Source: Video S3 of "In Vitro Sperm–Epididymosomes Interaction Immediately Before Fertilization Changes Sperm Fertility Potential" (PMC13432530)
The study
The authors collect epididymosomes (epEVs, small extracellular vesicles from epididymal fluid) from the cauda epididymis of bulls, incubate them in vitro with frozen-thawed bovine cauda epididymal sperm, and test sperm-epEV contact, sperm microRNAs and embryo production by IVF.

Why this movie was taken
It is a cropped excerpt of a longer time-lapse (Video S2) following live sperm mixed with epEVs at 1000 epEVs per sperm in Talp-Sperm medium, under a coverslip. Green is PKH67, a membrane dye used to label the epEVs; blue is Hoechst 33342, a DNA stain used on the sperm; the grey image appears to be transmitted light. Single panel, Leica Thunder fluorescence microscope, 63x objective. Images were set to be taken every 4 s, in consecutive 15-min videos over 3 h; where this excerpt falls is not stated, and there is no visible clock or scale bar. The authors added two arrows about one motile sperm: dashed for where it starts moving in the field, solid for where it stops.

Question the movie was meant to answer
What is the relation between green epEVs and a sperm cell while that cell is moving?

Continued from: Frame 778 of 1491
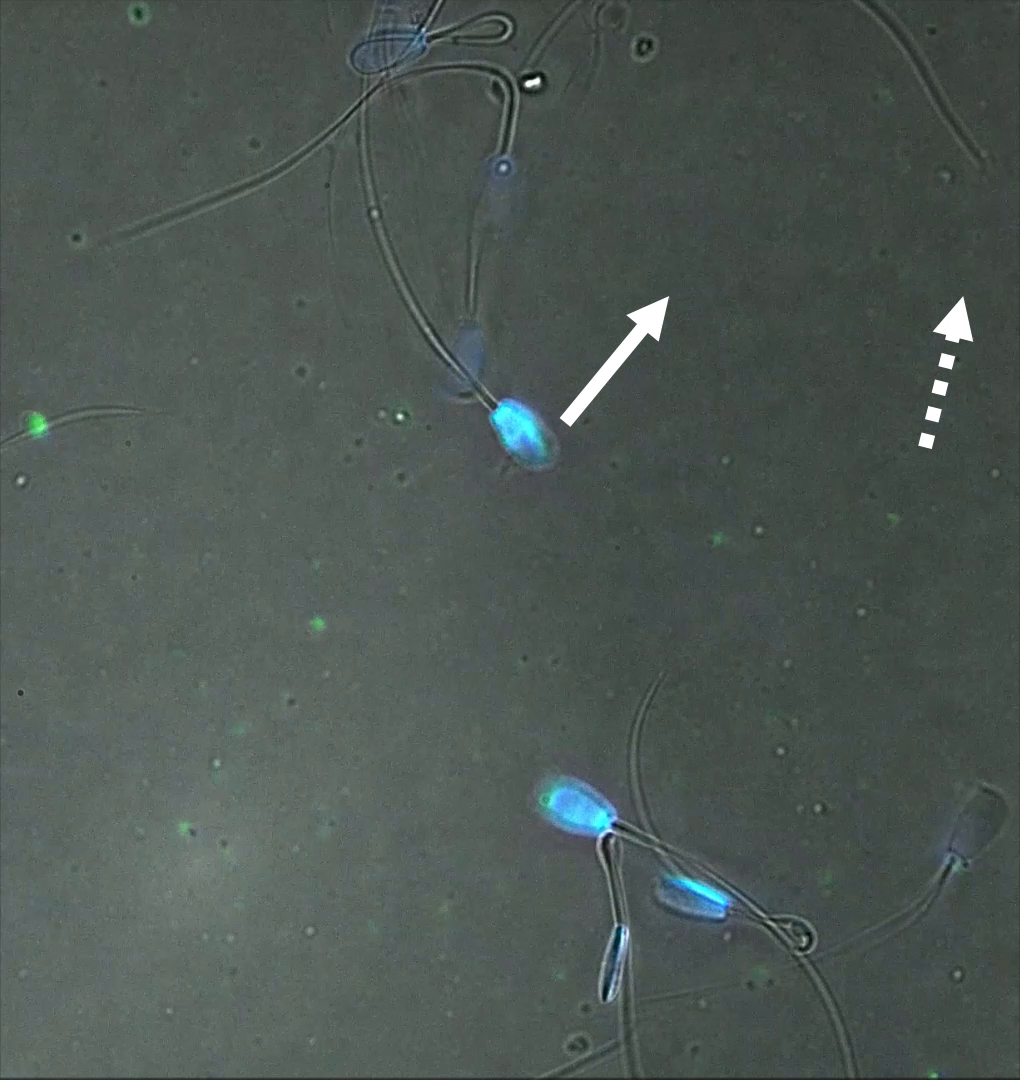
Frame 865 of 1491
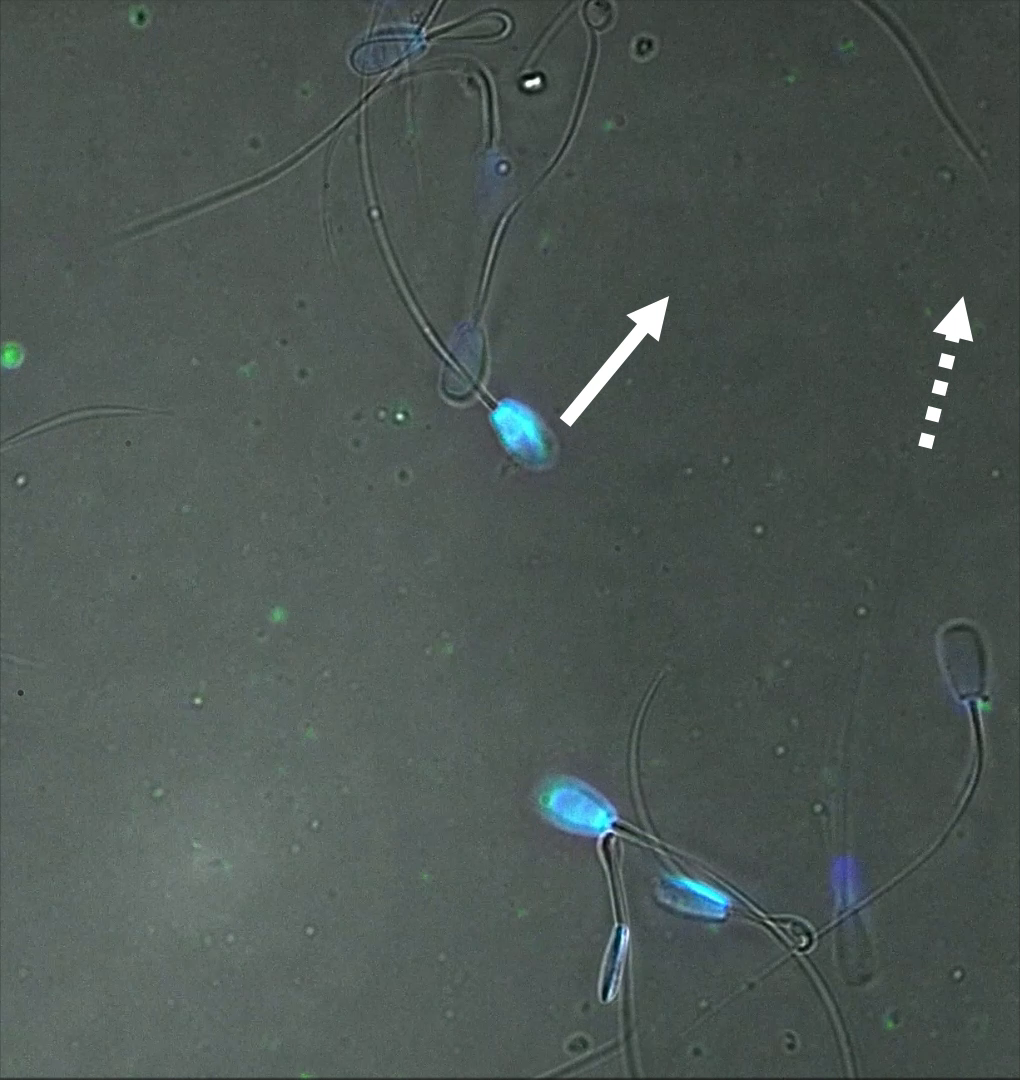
The carrier sperm now gives the clearest view yet of where its PKH67-labelled material sits: at the neck, just to one side of the head-tail junction. It swims head first for about two head-lengths, still turning the same way, and the spot stays at the neck as its outline sharpens, on the flank it has held since it entered. This argues against attachment over the nucleus, and against the cell rolling continuously as it swims. Its pace holds at just under 3 µm per image. A small dark body beside the spot could be a vesicle cluster, membrane debris or a remnant droplet holding dye, so neither docking nor fusion is proven.

A second sperm enters and swims past the carrier, several times faster, with no resolvable PKH67. Its Hoechst signal trails its outline because the channels were exposed at different times.

The bright aggregate drifts off the held tail, so that overlap was also transient. The motionless lower head keeps its spot, and the upper tangle still flexes.

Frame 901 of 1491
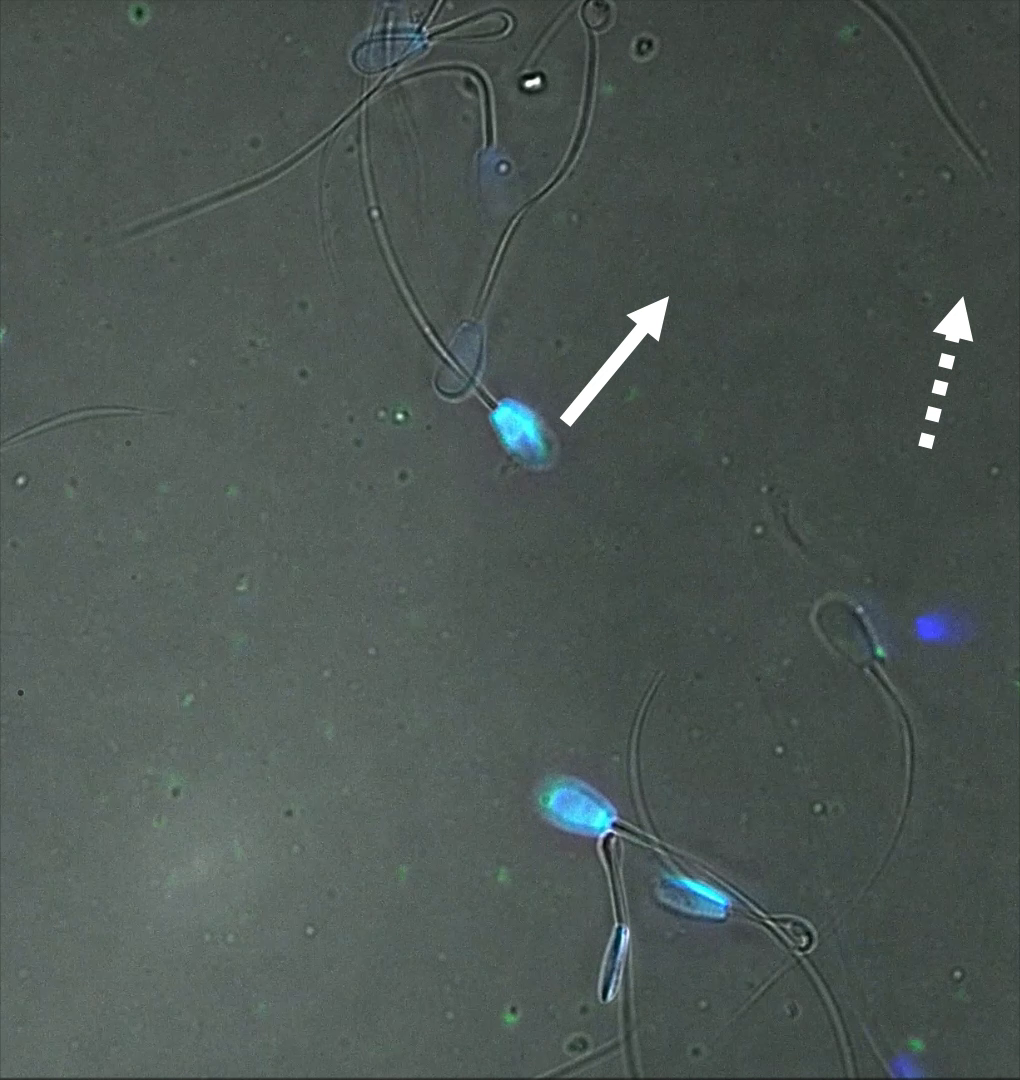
The carrier sperm keeps its PKH67-labelled material through a close encounter with another swimmer, the hardest mechanical test so far. It first edges forward by a fraction of a head-length. A newcomer then enters from the field's edge and overlaps its head region; the carrier's head swings sideways toward the centre by about a head-length, more abruptly than its earlier gradual turn in that direction. A collision or the newcomer's flow probably helped, though one strong asymmetric beat could also do it. PKH67 briefly smears away from the neck because the head moved between channel exposures, then reappears at the neck, on the same flank. This supports firm attachment or dye held within a neck structure such as a droplet, but still not fusion.

The isolated Hoechst-stained nucleus beside the carrier is probably the newcomer's; neither it nor the earlier passer-by, now leaving the field, shows clear PKH67. The large free particle drifts out of view, while the motionless lower head retains its spot.

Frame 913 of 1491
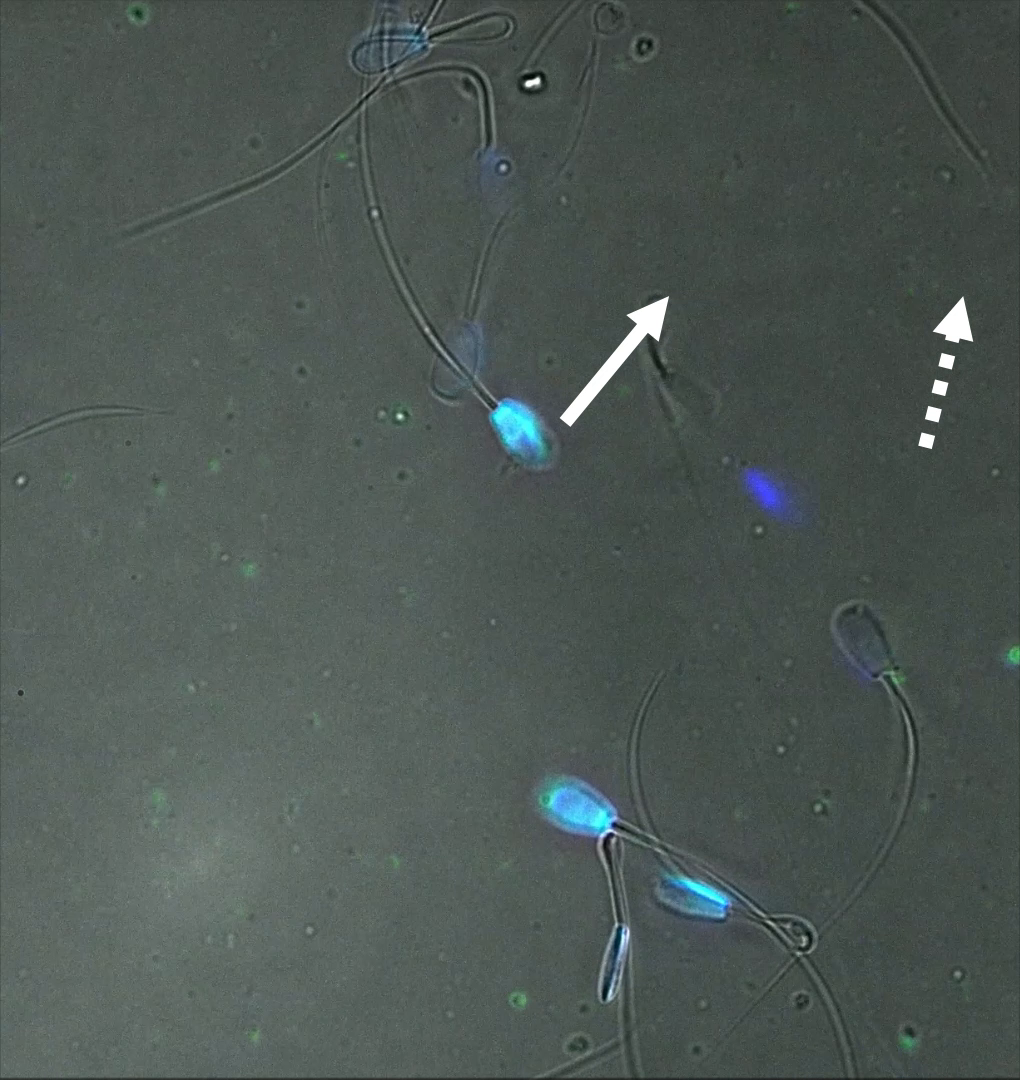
The carrier sperm yaws back after the newcomer passes, and its PKH67-labelled material stays at the neck. Its head swings about a third of a head-length back toward the field's edge, and the neck slips slightly backward. The earlier sideways swing was therefore partly temporary, as expected from a push or flow by the newcomer, but ordinary head yaw during flagellar beating would look similar. The PKH67 signal is fainter yet sits on the same flank, so the dimming fits a roll or focus change better than release.

The newcomer swims on, covering over two head-lengths between images while the carrier makes no forward progress. Its Hoechst-stained nucleus again trails its outline along the same path, supporting the earlier assignment of the isolated nucleus to this cell. It shows no resolvable PKH67.

In the upper tangle, one flagellum partly leaves focus, probably through residual beating. The motionless lower head retains its spot.

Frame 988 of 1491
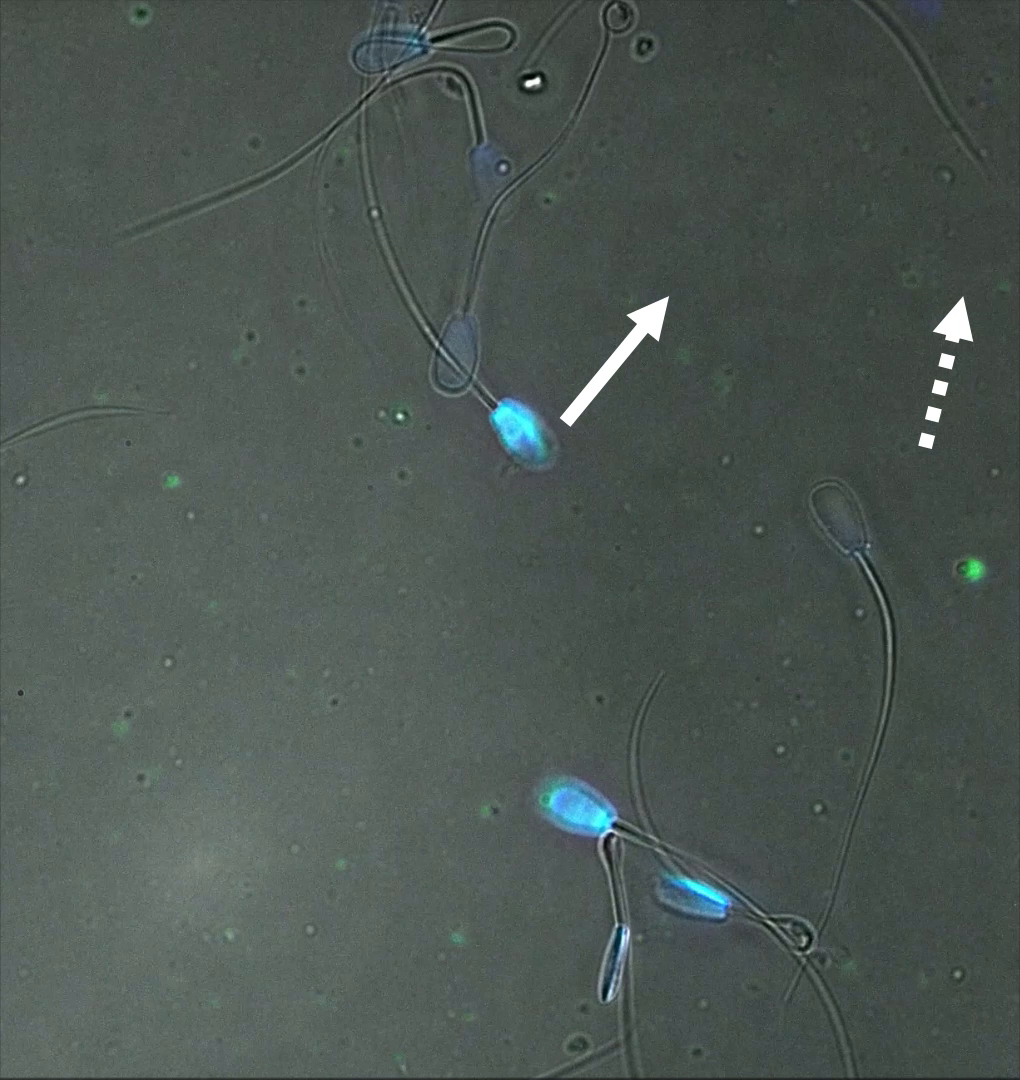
The carrier sperm's link to PKH67-labelled material is now in some doubt. The neck signal is clear early in the interval, then dims as the head blurs. Once head and neck return to sharp focus no compact spot is resolved: only a faint, diffuse PKH67 trace lies at the start of the midpiece, with small refractile points flanking the junction. Defocus of the whole cell therefore explains this loss less well than before, and a nearby free particle stays bright, arguing against general bleaching. Release is possible, but so are a partial roll carrying the spot to another height, local bleaching or dye dispersing into membrane; only a returning spot would separate these.

The cell advances about one and a half head-lengths, its flagellum straightening. That large free particle drifts more than a head-length in broadly the same direction, so flow may now assist its progress, unlike earlier.

The newcomer has left. In the upper tangle a held head and its long tail swing back into focus, and the motionless lower head retains its spot.

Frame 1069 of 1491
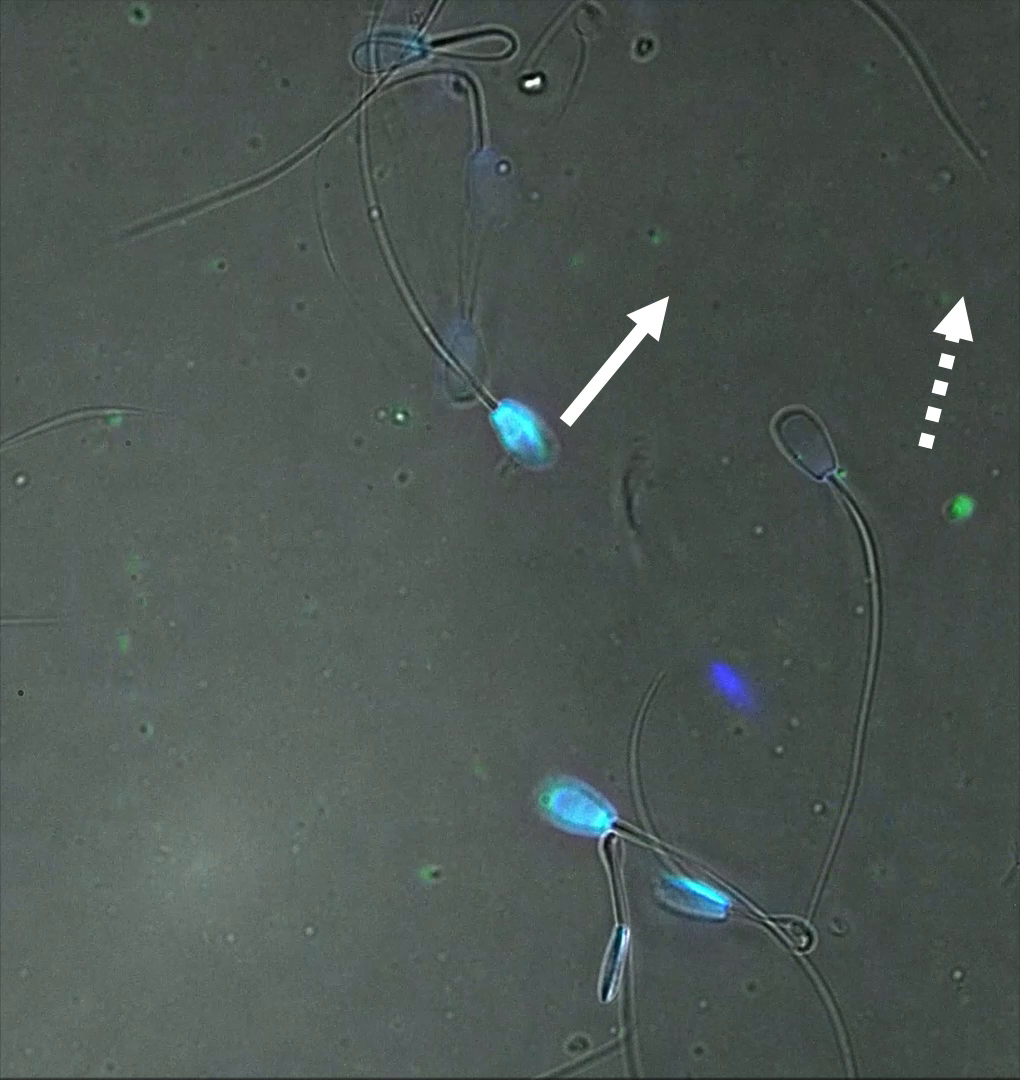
The carrier sperm still holds its PKH67-labelled material: the spot returns at the neck, on the same flank as before, so release now looks unlikely. Permanent bleaching or dispersal of the dye would not restore a spot either. It returns just where the small refractile point lay, so that point is probably the same body, dimmed by slight defocus or a partial roll. Its nature, docked vesicles or a dye-holding droplet remnant, remains open. A second, much fainter PKH67 spot appears late, on the opposite flank about halfway along the head, and moves with the cell between images; it may be a smaller attached particle.

The carrier's flagellum bends only modestly, and the cell advances about one head-length, at half its previous pace. The nearby large free particle drifts nearly as far in a similar direction, so flow may supply part of this progress.

A fast swimmer crosses the carrier's distal tail, then covers two to three head-lengths by the next distinct image, with no resolvable PKH67; the neck spot persists afterward. Free PKH67 near the carrier's tail end is gone at the close, so that meeting was probably transient. In the upper tangle a held head and its tail leave focus, while the motionless lower head keeps its spot.

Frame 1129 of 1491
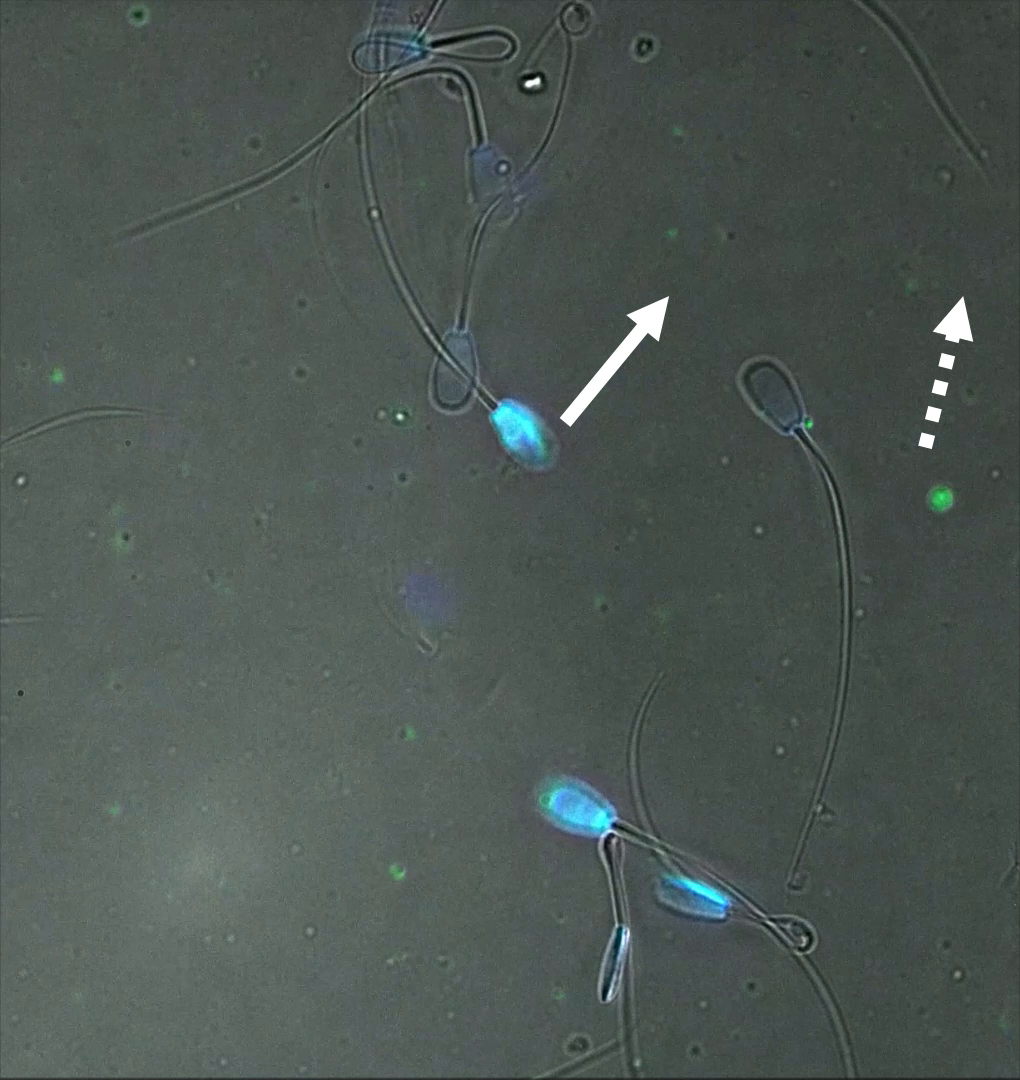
The carrier sperm still swims with its PKH67-labelled material, which stays compact and bright at the neck, on the same flank, in every distinct image. The much fainter second spot on the head's opposite flank also recurs and travels with the cell, as an attached particle would. The cell advances about two-thirds of a head-length, while the nearby large free particle drifts only about a quarter in a similar direction. Flow therefore explains only part of the movement, and the gently bending flagellum probably supplies the rest, its end now clear of the held sperm's looped tail.

This slow, well-focused head still shows little Hoechst signal, so focus and dwell, which I offered earlier, cannot fully explain the brighter held heads. Membrane damage there is plausible, though a fast swimmer's nucleus is also bright. On the carrier, PKH67 confined mainly to the neck argues against dye soaking generally into a leaky head, but not against a droplet remnant.

The fast swimmer leaves. A blurred, slower sperm passes the upper tangle and a second slow one works its way into it; neither shows resolvable PKH67. In that tangle, a held head and tail return to focus.

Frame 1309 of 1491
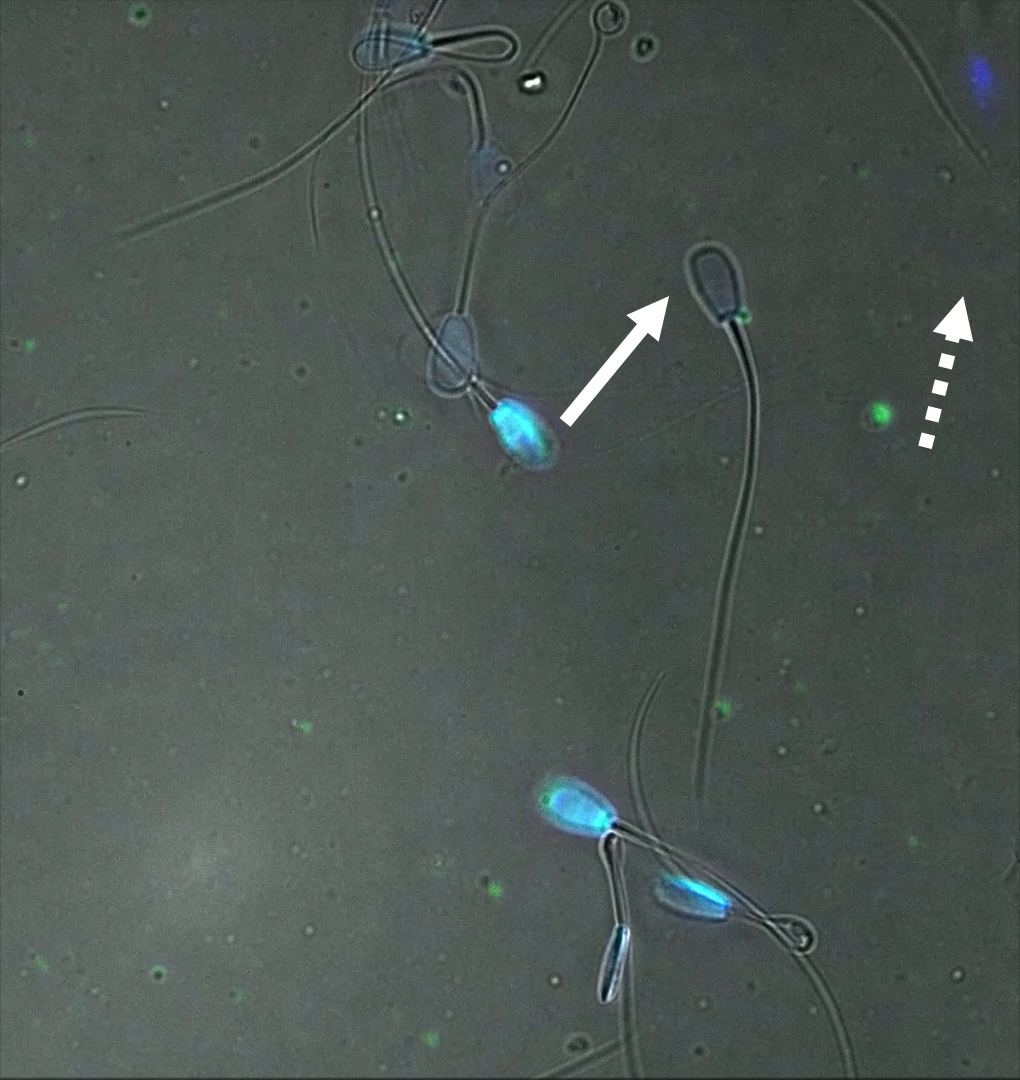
The carrier sperm keeps its PKH67-labelled material at the neck as its own thrust becomes hard to separate from flow. It moves about one and a half head-lengths, reaching the authors' endpoint arrow, with the spot on the same flank throughout. The nearby large free particle drifts over a head-length in nearly the same direction, so flow could supply most of this progress, more than I allowed last time. The flagellum still changes from a broad curve to a shallow S, and the head turns slightly back against its earlier turn, consistent with weak beating, although flow or drag could also reshape a nearly passive tail.

The blurred, slower sperm appears to pass the lower held heads and leave, without resolvable PKH67. Near the carrier's distal tail, another PKH67 particle appears; binding is not shown. In the upper tangle, the slow newcomer works down to the held heads and lodges against one, its flagellum fanning beside it, so a swimmer can be trapped while still beating. A held sperm beside it also bends and straightens its tail. The motionless lower head retains its spot.

